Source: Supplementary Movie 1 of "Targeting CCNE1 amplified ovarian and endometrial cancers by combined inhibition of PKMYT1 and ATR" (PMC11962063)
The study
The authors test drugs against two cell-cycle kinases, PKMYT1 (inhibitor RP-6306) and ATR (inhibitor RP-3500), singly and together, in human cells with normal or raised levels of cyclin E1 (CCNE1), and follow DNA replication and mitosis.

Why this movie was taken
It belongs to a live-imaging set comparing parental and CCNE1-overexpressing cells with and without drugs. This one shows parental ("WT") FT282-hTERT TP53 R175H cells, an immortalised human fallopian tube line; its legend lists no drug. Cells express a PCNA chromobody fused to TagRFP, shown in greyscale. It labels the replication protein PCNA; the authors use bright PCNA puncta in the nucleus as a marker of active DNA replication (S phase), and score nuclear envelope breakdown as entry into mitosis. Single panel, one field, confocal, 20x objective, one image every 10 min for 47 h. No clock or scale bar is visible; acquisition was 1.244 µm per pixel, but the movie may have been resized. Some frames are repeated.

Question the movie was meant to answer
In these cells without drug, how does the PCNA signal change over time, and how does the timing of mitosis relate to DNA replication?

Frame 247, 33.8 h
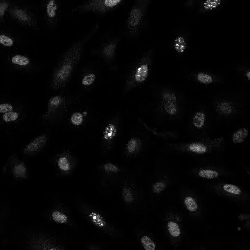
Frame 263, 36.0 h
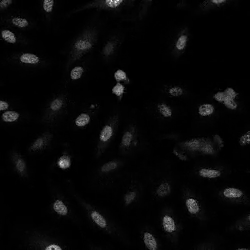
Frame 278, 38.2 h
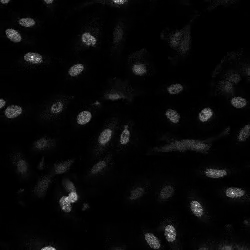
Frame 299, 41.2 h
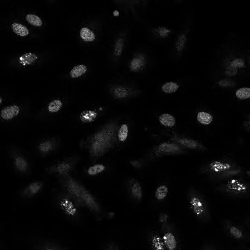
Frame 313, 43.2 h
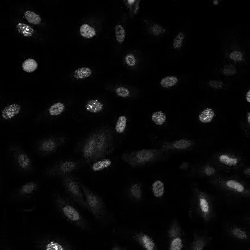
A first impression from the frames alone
A small PCNA-positive body accompanies one nucleus for about 8 h: candidate micronucleus. Seen: a faint body much smaller than a nucleus sits next to this nucleus at 33.8 h, lies on another side at 34.9 h, and stays nearby at 36.0-41.2 h while the main nucleus goes from smooth to punctate. The body shows no clear foci of its own. Established: p53-deficient cells tolerate micronuclei, which often import and replicate poorly. Inference: it could be a micronucleus out of step with its main nucleus, or only an attached cell fragment. The same cell later shows an unusual foci order and a G2 of only about 1.5 h, so it merits lineage tracing.

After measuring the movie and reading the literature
A small glowing speck accompanies one cell nucleus
In one untreated cell, a small glowing speck stays near the nucleus for about 7.5 hours and partly moves with it, but without a DNA label nobody can say whether it is a micronucleus or, as seems more likely, a scrap of another cell being carried along.

First, what cannot be done: the movie has no DNA or membrane label, one z-plane at NA 0.45, and a body only about 3.6 pixels wide. Whether the speck is a micronucleus, and whether it replicates, is untested.

What is seen, in one cell: a compact body about 4.5 µm wide stays near one nucleus from 34.0 to 41.5 h. After frame 262 it is measured in 34 of 34 unique frames, with a peak near 65 grey levels against 83 for the nucleus and 2-3 for background. Earlier it is lost for some frames against the nucleus, so continuity before frame 260 is likely, not proven.

Does it belong to this cell? Partly. Its y-steps follow this nucleus (r = 0.80; at most 0.42 for 12 others), but its x-steps do not (r = -0.12). No circular shift of 30 beats the match, yet the best reaches 0.793, so this is weak support.

What is it? A carried fragment or division remnant is my preferred inference (about 60%), a micronucleus second (about 30%). The body ranges ~4-19 µm from the nuclear edge and changes side. Six of seven other long-lived speck tracks, counting this one as the seventh, lie well away from detected nuclei at similar brightness, and one fragment remains after a cell crawls past. It is undetected in 12 of 12 unique frames before it emerges, but the same detector misses it when it touches the nucleus, so it may have been hidden. Its near-nuclear brightness and its vanishing over the nucleus fit a micronucleus.

Lack of foci is no evidence of failed replication at this resolution. The body's signal does not follow the nuclear signal (r = 0.12), as an inert fragment would also show.

The host cell is not shown to be unusual. Its G2 of about 1.5 h falls among four comparison cells at about 1 to 4 h, and foci contrast rises and collapses in the same way.

Of five other movies, one (Movie 2) has a similar near-nuclear speck; four have long-lived specks of some kind.

The paper scores only S-phase mitotic entry in the movies and counts micronuclei in fixed cells, about 2% in WT with RP-3500. Nearest opened work follows persisting micronuclei and midbodies carried for hours; delayed micronuclear replication is reviewed in a check. Nothing new remains beyond one unresolved example. DNA and membrane labels with z-stacks would settle it.

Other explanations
MICRONUCLEUS, about 30%. For: size; signal near nuclear level and far above cytoplasm (65 against 83 and 2-3); y co-motion; repeatedly passes over or under the nucleus, and vanishes there. Against: distance, side changes, late emergence, lookalikes with no nucleus. WT micronucleus frequency in the paper is about 2% in fixed cells, with RP-3500: low, but one such cell would be expected in a field of dozens.
CELL PROTRUSION, RETRACTION TIP OR VESICLE holding reporter, about 8%. For: lies along a faint extension at 36-40 h. Against: compact, near-nuclear-level peak.
FOCUS OR COMPRESSION ARTEFACT, about 2%. Against: 34 of 34 unique frames with a consistent peak.
TWO BODIES before and after the gaps: not excluded.
ABNORMAL CELL CYCLE OF THE HOST: not supported. Foci collapse at 43.2-43.5 h and signal homogenises at about 44.8 h, so G2 is about 1.5 h. Four cells without a tracked body give about 2 h (cell A), 1-1.5 h (cell B), 1.5-2 h (upper left) and 3.5-4 h (neighbour), read from foci contrast and rounding. The subject is within this range though shorter than the neighbour. Contrast rises and then collapses in all of these, so no unusual order appears by this measure; spatial pattern was not scored.

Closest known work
Nearest, opened: PMC7502055 (passages): HeLa-H2B-GFP imaged up to 96 h; most micronuclei persist, 10-20% reincorporate, extrusion and degradation rare or never. Same: a small body followed beside a nucleus. Differs: DNA label, etoposide. What is left as new: only a single unlabelled example in another cell line.
PMC6639393 (passages): HeLa cells take up released midbodies; 57% of 14 still visible after 16 h, moving in cytoplasm. Same: a mobile body carried for hours. Differs: midbody label.
PMC8080619 (review, passages): micronuclei with import defects, delayed replication and rupture; covers the 'out of step' idea.
PMC9046089 (passages): same FT282 chromobody line; micronuclei in RP-6306-treated CCNE1-high cells; its movies used through-cell z-sections.
Not opened: PMC3447815 (PCNA chromobody); PMC7994562 (secreted midbody remnants).

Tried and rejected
Tracing to a lagging chromosome: likely parent divides at about 24.7 h, but the daughter is out of focus until about 31 h and no small body could be linked.
Brightness as proof of nuclear import: rejected, specks without a nucleus are comparable.
Absence before frame 246 as proof of outside origin: weakened, since the detector also misses the body against the nucleus.
Co-motion as proof of attachment: weakened by no x-correlation and a best shifted value of 0.793.
Whole-image phase correlation (5.1, -4.8 px): dominated by moving cells; neighbouring nuclei used instead.
G2 comparison: 'mid' failed to seed, 'low' was lost before mitosis, 'bigLL' (a large nucleus) had no clean end of foci; all left out. First attempt crashed. Frame 230 gave a high detector value (9.4) with a nuclear mask half its neighbours' size and was treated as mis-segmentation.

